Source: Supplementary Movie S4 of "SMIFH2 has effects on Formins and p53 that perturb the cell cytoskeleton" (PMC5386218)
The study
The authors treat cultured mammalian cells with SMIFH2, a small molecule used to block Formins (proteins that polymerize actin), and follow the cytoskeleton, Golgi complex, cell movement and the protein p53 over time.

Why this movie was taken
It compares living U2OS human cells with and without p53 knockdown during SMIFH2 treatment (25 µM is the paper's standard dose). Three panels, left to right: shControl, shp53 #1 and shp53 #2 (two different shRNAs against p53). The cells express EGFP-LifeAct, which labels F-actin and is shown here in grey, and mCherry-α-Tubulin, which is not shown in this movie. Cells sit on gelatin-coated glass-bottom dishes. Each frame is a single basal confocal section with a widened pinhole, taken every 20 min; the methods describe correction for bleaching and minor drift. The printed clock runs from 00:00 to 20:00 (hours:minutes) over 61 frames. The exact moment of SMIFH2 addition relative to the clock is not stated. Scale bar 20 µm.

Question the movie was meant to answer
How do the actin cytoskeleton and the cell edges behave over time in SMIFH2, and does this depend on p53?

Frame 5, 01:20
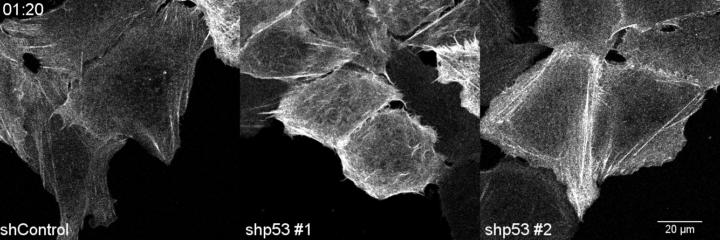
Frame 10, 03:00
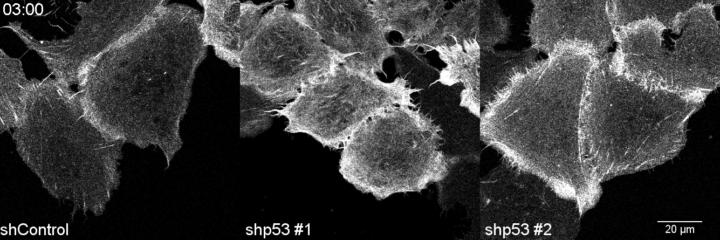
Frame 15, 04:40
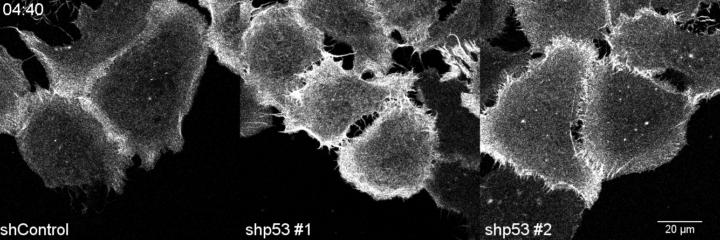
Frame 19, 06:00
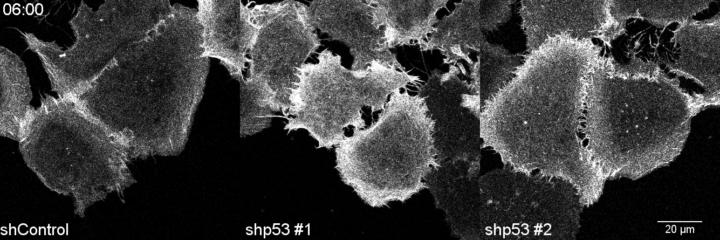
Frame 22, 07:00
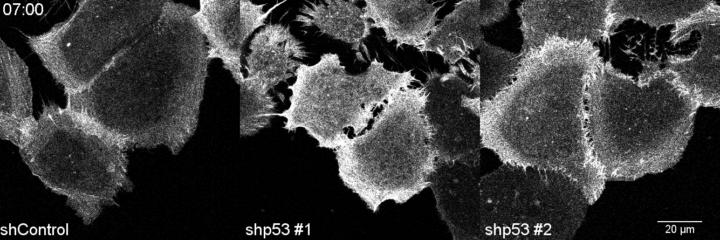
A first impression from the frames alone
A thin actin strand at one cell corner recurs for about 11 hours and marks where a new cell contact later forms. Close-ups show one or a few thin strands leaving this corner toward the dim left neighbour from 01:20 through many later frames to about 13:00, while the rest of the margin is reshaped. By 15:20-16:00 the left neighbour reaches the same corner, and fibres aligned along the junction appear there. A long-lived retraction fibre or intercellular tether could keep an adhesion memory or track that guides re-contact, even while SMIFH2 disrupts stress fibres. The strand's continuity and its role as a guide are inferred, since frames are 20 min apart and chance meeting is possible.

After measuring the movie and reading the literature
Two loosening cells stay joined by thin threads
In one pair of cells, touching neighbours drew apart during drug treatment, stayed joined by thin actin threads for hours and then broadened the same contact again, so the later contact is an old one restored and nothing shows that a thread guided it.

What is missing comes first: no test here can show that a strand guides cells together. That would need contact and membrane labels, strand cutting and many separations. There is one pair here and one comparable tether elsewhere, and the second went the other way.

The first reader saw a thin actin strand at a cell corner for about 11 hours and thought it marked a later new contact. The strand is real; the contact was not new. In the first frames the two cells touch or overlap, with several spikes from the corner lying over the dim neighbour; the microtubule movie of these cells agrees. The margins then draw back, the cell above rounds up, and the pair stays joined by 2-4 strands, then mostly one. At frames 24-43, the dimmest point on the best path between the cells is 20-99 grey levels, against 0-2 across the open gap just below. The same measure reads a parted pair as parted, 2-7, in Movie S1. One weak frame, 39, means a brief parting within the blur cannot be excluded.

The strand is not one object for 11 hours. One line drifts smoothly for nearly 7 hours; then, at frames 37-43, the bridge jumps between positions. The left cell re-spreads and the joined height grows from a few pixels to 28 by frame 48 and 36 by frame 53, with tubulin returning alongside.

This is best read as a junction that partly opens and closes again. Seams in both knockdown panels open with cross-strands; one nearly reseals, the other narrows but later reopens. In the control cells of Movie S1 a faint tether spans a gap for about six hours, breaks, and the gap stays open for hours. So 1 of 2 long tethers ended in a wider contact, and tethers are not limited to p53 knockdown.

The source paper reports the actin loss and recovery that could drive this. Its Fig. S1A even shows drug-treated cells linked by thin actin strands, unremarked, but re-closure is not reported. The nearest paper opened describes retraction fibres as a shape memory in dividing cells; resealing of junction gaps is known in endothelium. What remains new is one more example. Whether a surviving tether seeds the rebuilt junction is untested, as is the cause of the opening and closing.

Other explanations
1. Strand actively guides or remembers the site (about 7%). For: the contact widens where the bridge stood. Against: no lost contact was detected, so there was no site to find; the corner is also the closest point; bridge rows turn over before widening. In S1 control cells a tether spans a gap at about frames 7-26 (02:00-08:20), is gone by 27-28, and the gap is still open at frames 34-52. Caution: that tether is faint; the bridge measure gives only 2-4 at frames 19-21 although the strand is visible at frame 20, so the count there rests on viewing; and those cells move, so the site is approximate. 
2. Succession of unrelated filopodia (about 7%). For: jumps at frames 37-43. Against: smooth course at frames 16-36. 
3. Separate cells meeting by chance (about 1%). Against: prior contact and bridging. 
4. Artefact (under 1%). Against: bridge far above open-gap control, little drift. 
5. Open-ended nanotube: cannot be tested; tubulin in the strand may be bleed-through.

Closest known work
Nearest opened: PMC7614879: retraction fibres keep a memory of cell shape and daughter cells respread along them. Same: persistent fibres and respreading. Differs: mitotic cell to substrate, not interphase cell to neighbour. 
PMC7815704 (opened): endothelial junction gaps close by intermittent lamellipodia that restore VE-cadherin sites. Same: local opening and resealing. Differs: cell type, lamellipodial mechanism. 
PMC13237313 (opened): tubes can form by cell dislodgement. Same: thread between cells. Differs: cytoplasmic continuity, untested here. 
PMC3258175 (not in the open collection): lead only, on bridges in endothelial junction formation. 
PMC8121067 (not opened, search abstract): SMIFH2 also inhibits myosin 2. 
Left as new: only one U2OS example of a contact narrowed to strands for hours and widened again in SMIFH2.

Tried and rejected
The guiding claim needs re-contact rates at strand-bearing versus bare margins: not possible, too few separations. Joined height before frame 20 as contact of this pair: rejected, the upper cell fills the window. The bridge positions of a check: rejected, often on the window edge; rows come from a check. Upper rounded cells of shp53 #1 as counter-cases, used in the first draft: withdrawn. One stays close to or touching the central cell and is in contact again by frame 56; both shrink and bleb and may be dying. Tubulin as proof of cytoplasm in the strand: rejected. p53 dependence: rejected, a tether also occurs in shControl cells. S2 and S3 were not opened; their captions describe migration and cell death and name no actin label.

